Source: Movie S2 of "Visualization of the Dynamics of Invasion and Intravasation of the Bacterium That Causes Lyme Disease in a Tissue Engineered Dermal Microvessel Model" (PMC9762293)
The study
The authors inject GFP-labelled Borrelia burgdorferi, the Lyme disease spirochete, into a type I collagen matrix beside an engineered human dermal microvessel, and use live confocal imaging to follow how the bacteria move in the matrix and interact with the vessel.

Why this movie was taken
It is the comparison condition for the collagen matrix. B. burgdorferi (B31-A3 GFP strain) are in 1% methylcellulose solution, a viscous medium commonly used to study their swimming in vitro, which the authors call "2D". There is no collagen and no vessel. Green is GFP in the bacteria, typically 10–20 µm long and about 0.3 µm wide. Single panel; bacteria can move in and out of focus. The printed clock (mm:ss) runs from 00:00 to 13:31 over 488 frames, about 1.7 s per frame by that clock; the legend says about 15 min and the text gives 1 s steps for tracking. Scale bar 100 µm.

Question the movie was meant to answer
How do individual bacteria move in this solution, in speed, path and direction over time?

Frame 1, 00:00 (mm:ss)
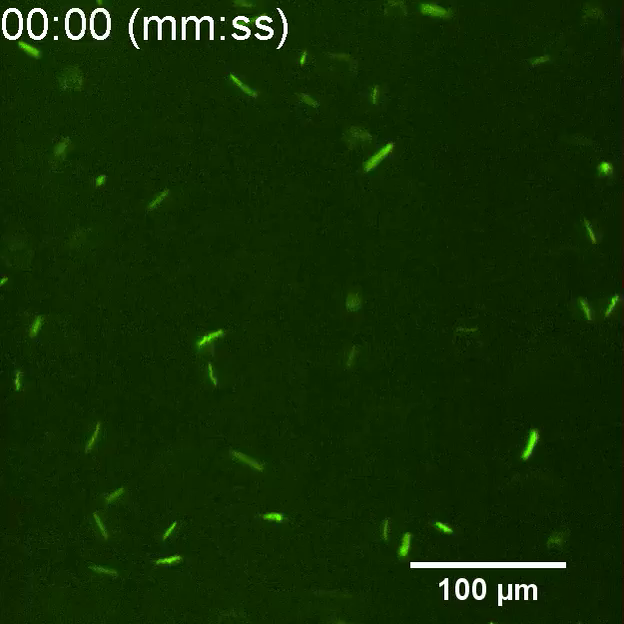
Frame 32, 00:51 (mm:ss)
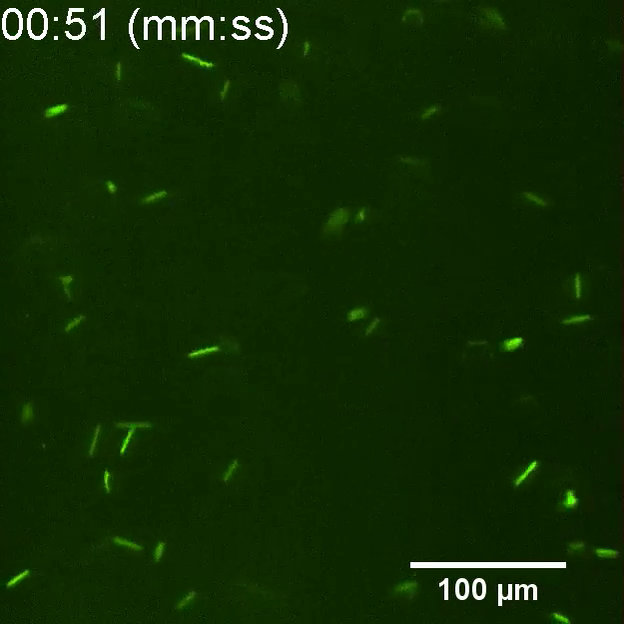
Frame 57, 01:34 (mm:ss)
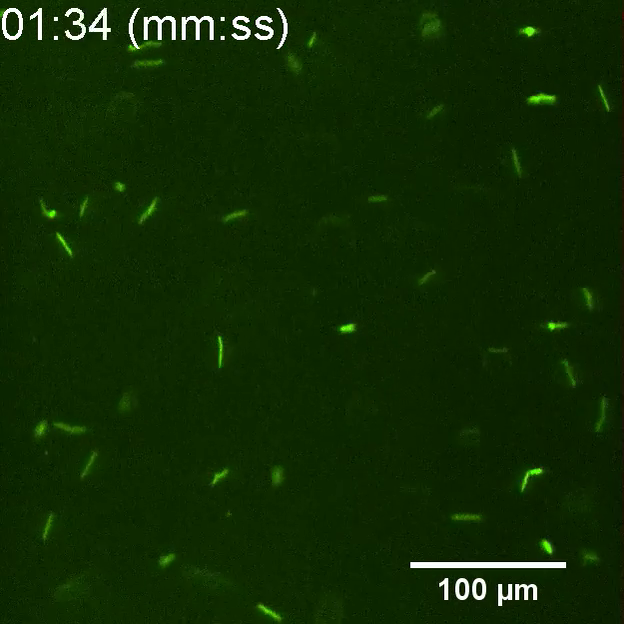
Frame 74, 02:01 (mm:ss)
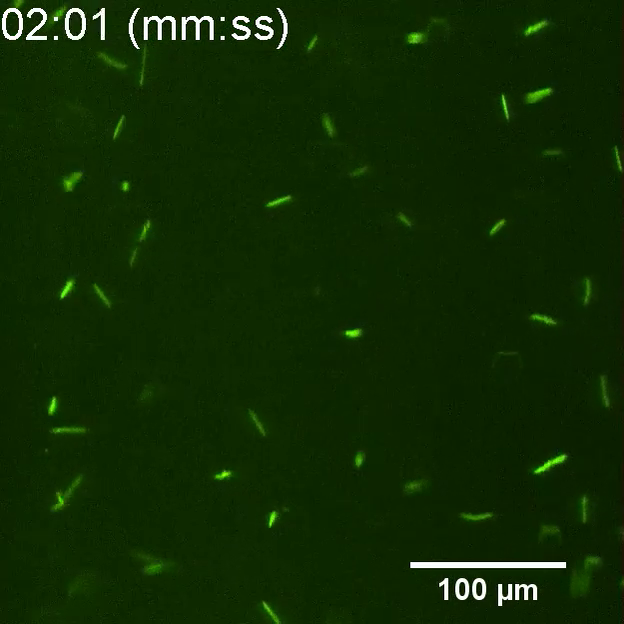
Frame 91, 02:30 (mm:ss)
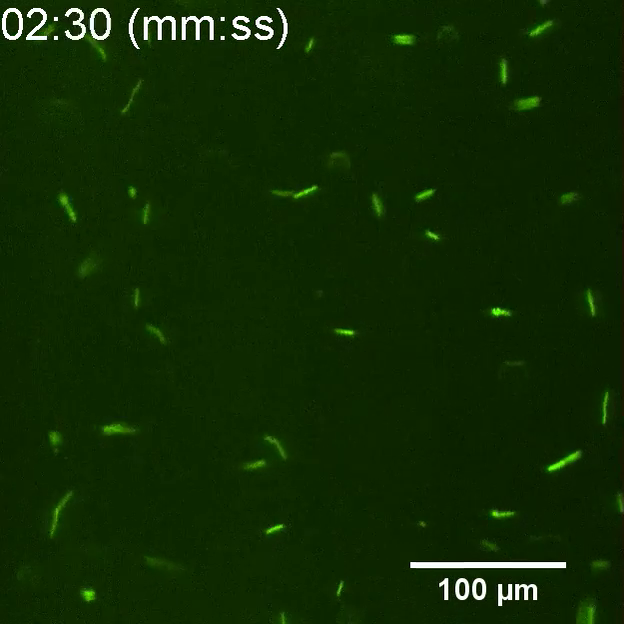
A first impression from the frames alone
A passive bright body seems to be picked up at a spirochete's tip and towed away. Seen: a compact bright spot, much shorter than a normal cell, is present from the first frame. It creeps slowly right and down for about 8 min, with no sign of swimming. From about 06:34 to 07:44 one or two cells lie with a tip at or beside it, making a V with the spot at the apex (06:57, 07:37, 07:44). By 08:30-08:37 a cell at that place carries a bright knob at one end, and it swims upward with the knob trailing (08:54, 09:15, 09:27, 09:38). In the sampled frames from 08:54 no free spot remains where it had been. The notes describe the spot's neighbours and the bright-ended cell separately and never link them. Inference: the cell's pole adhered to a particle, minicell or rounded cell and pulled it as cargo, which would show that a tip can bind and hold a load while the flagella drive a run. Main alternative: the spot was itself a folded, end-on or rounded spirochete that partly unfolded and resumed swimming, with the knob being the part still folded. Either would be notable: tip-mediated cargo towing, or recovery from about 8 min of inactivity.

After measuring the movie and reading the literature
Lyme spirochete seems to tow a bright spot
In one event, a swimming Lyme disease bacterium meets a small drifting fluorescent body with its side, and a bright knob that probably is that body ends up at the swimmer's rear and travels about 80 µm with it.

The tests that would prove pickup, depth stacks and a second colour, cannot be run on this movie. One test that could be run weakened the case. The swimmer's brightness after the merge matches swimmer plus spot (about 25k against 17.5k plus 8k), but isolated rods in this movie brighten as much without a capture in 8 of 68 comparisons, and the total later declines. A cell in Movie S7 also shows a bright end that comes and goes with no capture seen. I lowered the probability of towing from 85% to about 75%.

What is seen is one event. A compact body, about 3 x 2 µm, creeps steadily for 283 frames without swimming. Cells overlap it in four earlier episodes without taking it away. At frames 281-285 a bright rod, B, which is separate and has no knob, slides alongside so that the spot touches its flank. The two merge. B then has a bright thickening at mid-body, which by about frame 307 lies near its rear. During that shift the knob stays roughly in place while B's leading end, with reversals, moves ahead. Over frames 312-349 knob and cell travel about 80 µm together; their steps correlate at 0.91, and on average the knob also moves back when B backs up. No free spot is seen at the old place. A persistent end knob occurs in 2 of 60 rod tracks; the other cell enters the field with it, so its capture was not seen.

Towing explains the timing, the mid-body start and the co-movement. The first reader's tip-binding claim is not supported: contact was on the flank. That the spot was itself a spirochete that unfolded is unlikely, because B was there all along. The chief rival is that the spot left focus just as B formed its own bright end. Why the body stuck, and what it is, are untested.

The source paper uses this movie for speed, direction and reversals; in the passages read, Figure 2 and Figures S3 and S4 nothing of this kind appears. The nearest paper opened, on Leptospira, describes beads that stick spontaneously, move along the outer membrane, lag through drag, and are carried at the posterior end. What remains as new is one probable case in B. burgdorferi with a naturally present body.

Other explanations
(a) B forms its own coiled, bent or tilted bright end while the spot leaves focus independently (about 12%). For: Movie S7 bright end, second knobbed cell, coiled ends reported in Borrelia, rod brightness varies (8 of 68 pairs). Against: both changes fall within about 3 frames at the same place, after 283 frames in focus; the thickening starts mid-body. 
(b) The body is a whole spirochete seen end-on, stuck to B (about 10%; still towing). For: two other compact bodies became rods. Against: compact in the frames viewed before and during towing, and dimmer (median about 7.5k versus about 20k, saturated). 
(c) The spot is a folded spirochete that unfolded and swam away (about 3%). Against: B exists separately before, and one rod plus one spot become one rod. 
(d) Unattached overlap: does not fit about 80 µm of co-movement with reversals. 
(e) Splice or compression: raised frame differences only at 300, 301, 304, 305, after the merge.

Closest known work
PMC7434897 (opened, passages), nearest: beads attach spontaneously to swimming Leptospira, move on the outer membrane, are retarded by viscous drag; cells with a bead at the posterior end were measured. Same: attached load, shift to rear, towing. Differs: genus, added beads, laser trap. Left as new: one apparent case in B. burgdorferi with a naturally present GFP body. 
PMC8837006 (opened, passages): review citing Charon 1981 bead movement along Leptospira; Charon not found. 
PMC5387694 (opened, passages): round bodies, blebs, coiled ends in GFP B. burgdorferi; no towing in the passages read. 
PMC8397704, PMC9849799, PMC10434198 (abstract openings only): bacterial hitchhiking or cargo transport in non-spirochetes.

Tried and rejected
Tip capture (flank contact seen). Unfolding (B separate beforehand). Additive fluorescence as proof: rejected after the control, since 8 of 68 rod pairs rise as much. Movie S1 as a negative control: not usable. Spot creep as measured bulk flow: too few nearby tracks. Whether the load slows B: not measured. Cannot be run here: depth stacks, membrane dye, beads, two-colour cells; these are needed for identity and for proof of attachment.

